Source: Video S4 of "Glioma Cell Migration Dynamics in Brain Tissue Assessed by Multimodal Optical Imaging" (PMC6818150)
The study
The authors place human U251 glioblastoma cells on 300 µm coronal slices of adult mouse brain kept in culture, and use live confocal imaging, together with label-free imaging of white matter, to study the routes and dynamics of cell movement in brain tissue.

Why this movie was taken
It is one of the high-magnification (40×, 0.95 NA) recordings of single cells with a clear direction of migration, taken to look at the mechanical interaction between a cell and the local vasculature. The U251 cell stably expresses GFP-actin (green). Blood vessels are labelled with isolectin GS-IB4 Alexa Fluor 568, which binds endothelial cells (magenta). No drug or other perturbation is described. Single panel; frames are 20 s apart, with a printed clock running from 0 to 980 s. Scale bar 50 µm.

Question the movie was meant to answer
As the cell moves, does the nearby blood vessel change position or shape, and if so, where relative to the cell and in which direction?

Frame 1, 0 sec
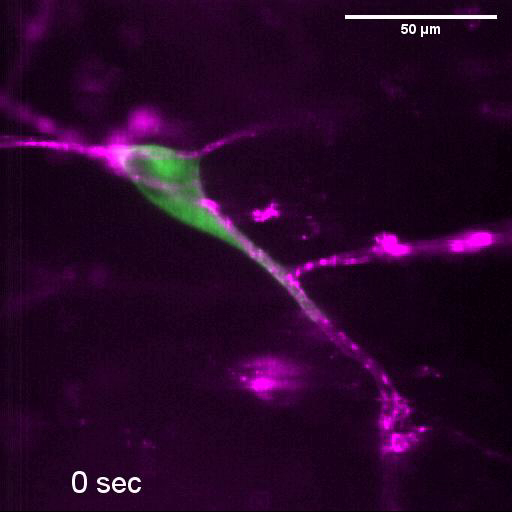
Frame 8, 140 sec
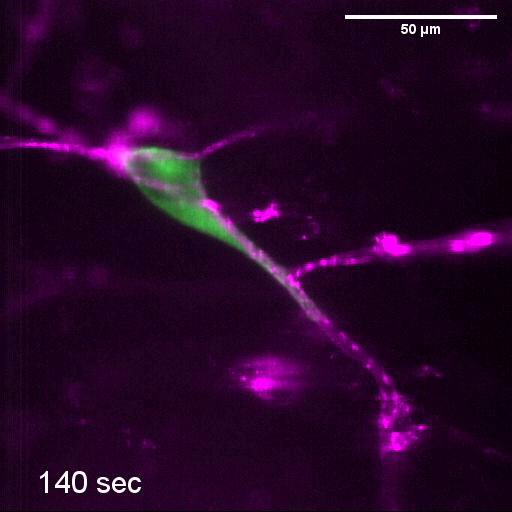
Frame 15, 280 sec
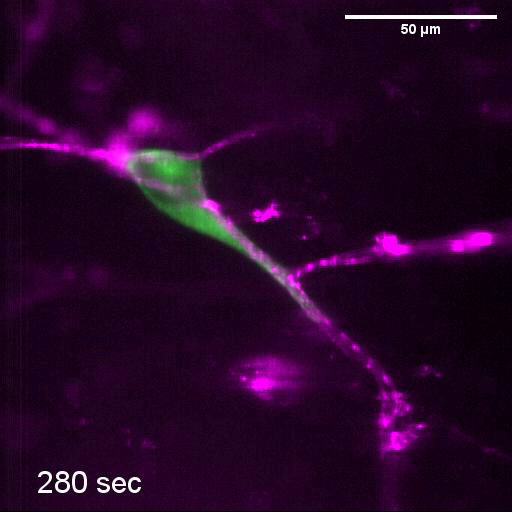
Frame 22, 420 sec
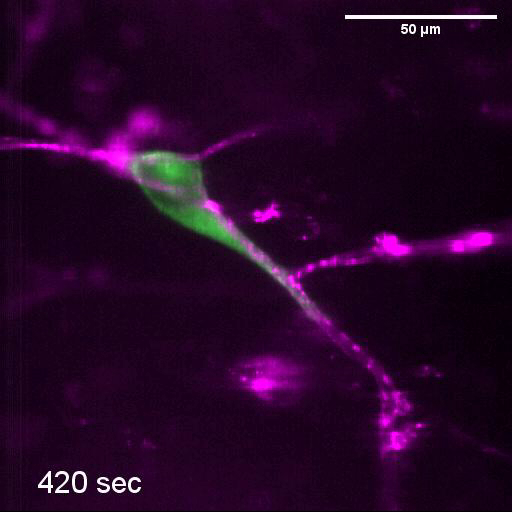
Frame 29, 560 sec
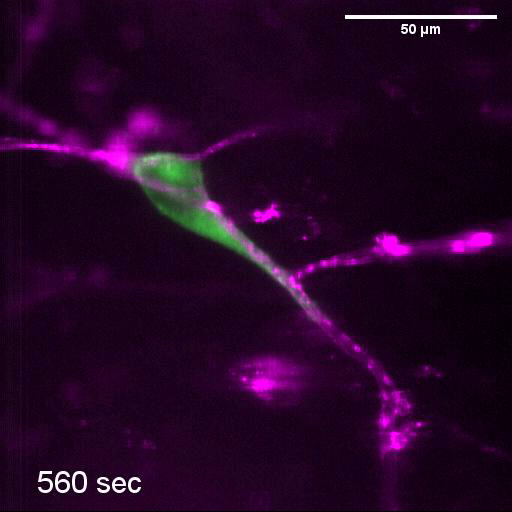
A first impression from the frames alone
The vessel converges on a point ahead of the visible cell instead of being pulled back under its tip. Seen: the wall under and just past the GFP-actin tip moves forward by about 2 µm while the far end moves back by 1-3 µm, starting in the first interval. The two motions meet roughly 30 µm beyond the tip. Established: a cell gripping at its tip should draw the wall there backward. Inference: the contractile centre is either a thin actin-poor or very dim extension of the glioma cell, or a host cell on the vessel such as a pericyte. In the second case the cell could be moving along a capillary that is itself shortening, and inward vessel motion would not by itself measure the cell's traction.

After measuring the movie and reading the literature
"Pushed" brain capillary also shortens ahead of cell
In one movie presented as a tumour cell pushing a brain capillary forward, the capillary farther ahead also slides back toward the cell, so that in the image it shortens at a fixed spot about 30 µm beyond the cell's visible tip; what causes this is untested.

What speaks against the mechanism comes first. If one contraction drew the capillary in from both sides, the two motions should run together. They do not: forward motion speeds up from about 1.1 to 2.5 nm/s, backward motion is fastest in the first quarter, and their fluctuations show no consistent relation. Tests with z-stacks, a host-cell reporter or laser cuts cannot be run on this file. The finding is one cell in one movie.

The movement itself is solid. The paper presents Video S4 as a glioma cell pushing a capillary forward. Tracking lectin spots, with a tracker accurate to hundredths of a pixel, and removing drift, the wall under the shaft and to about 12 µm past the tip moves forward 1.5-2.0 µm in 980 s. Beyond about 30 µm it moves backward: -1.2 µm in the lectin-rich net, -1.9 µm in the knot, -3.6 µm at a spur. The change of sign lies 29-32 µm past the tip at five of five times, and shortening is concentrated where the vessel enters the net. The cell-free branch in the same field shows no strain over 60 µm, and sharpness in the zone is unchanged overall, although three beads blur, so a partial contribution of depth tilt remains open.

The paper's kymograph line ends about 12 µm past the tip, so it shows the forward half only. A push can compress the vessel ahead but does not draw the far end back. Something else must act at or beyond the net. I infer a contracting or retracting host structure at about 40%; separate motions, one from the cell and one from the knot, at about 30%. A dim extension of the glioma cell is less likely but not excluded, since the brightest pixels ahead carry slightly more green than the cell-free branch. The vessel behind the soma hardly moves along its axis beyond drift, so it does not decide for or against a push.

In the companion pulling movie there is no reversal ahead of the cell within about 39 µm (0 of 1). Behind that cell, motion stops or turns slightly at a lectin-rich cluster, with scattered tracks, so such zones may also occur elsewhere.

The nearest work opened shows that glioblastoma cells bend slice vessels and alter pericyte contractility; the follow-up study finds all but one deformation pulling. Left as new is the reversal ahead of this single 'pushing' cell. Bead maps along the whole vessel for the other pushing cell would be the first check.

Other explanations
1. Two unrelated motions (about 30%): cell-driven forward motion plus independent retraction/relaxation of the far knot. FOR: different time courses, no consistent co-fluctuation. AGAINST: fixed crossing and strain at one place, although a boundary between two structures would give that too.
2. Authors' push as sole cause (about 15%). FOR: forward motion decaying ahead of the tip, 1.5-2.0 µm, near their 2.3 nm/s. AGAINST: a push does not draw the far end back. Force-balance evidence is weak: the vessel behind the soma shows almost no axial motion beyond drift (7 features, raw +0.09 to +0.70 µm), so no backward reaction is seen but none is excluded.
3. Dim, actin-poor extension of the glioma cell (about 8%). AGAINST: green ahead 2.2-3.3 grey levels at R 60-120 against 1.9-2.6 on the cell-free branch and 2.8-3.1 on the left vessel. FOR: the brightest ahead pixels are higher, 6.1 against 3.7 (n=75), and ahead G/R overall is 0.032 against 0.022 on the right branch and 0.031 on the left vessel.
4. Tilt, defocus or drift as full explanation (about 7%). AGAINST: sharpness ratios near 1 and no strain in cell-free vessel; still debris. FOR: three beads blur; no z-stack, and the methods do not say whether the 40x series are single planes.

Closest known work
Nearest opened: PMC4102477 (passages): GBM cells in brain slices bend and pull vessels with flectopodia and alter pericyte contractility; pericytes on silicone form local contractile nodes; hybrids sit on constricted vessels ahead of the tumour. Same: host contractility as a cause of vessel shape change near glioma cells in slices. Different: bending and constriction, not axial shortening ahead of one migrating cell. PMC11082118 (passages): follow-up with 14 PDX and 8 U251 cells, all deformations but one pulling, read as motor-clutch; leading-edge kymographs, no reversal ahead in the passages read. PMC6818150 (source): same movie, forward half reported as pushing. Abstracts only: PMC7012982, PMC10952742, PMC7201096. Left as new: the reversal and fixed shortening zone ahead of this one cell (n=1), beyond the reach of the published kymograph.

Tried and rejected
First tracking script returned no output and was rewritten. A 2D affine fit for the convergence centre gave a poorly constrained point off the vessel, so radial convergence is not claimed. I withdrew two earlier arguments: that forward motion behind the soma rules out pushing (its axial part is about drift), and that one contraction explains both motions with about 50% likelihood (time-course test against it). Green ripples beyond the tip move with lectin beads and occur on cell-free vessels, so they are not evidence of a process. Tracks under the soma carry little weight. Ten literature searches are not exhaustive.

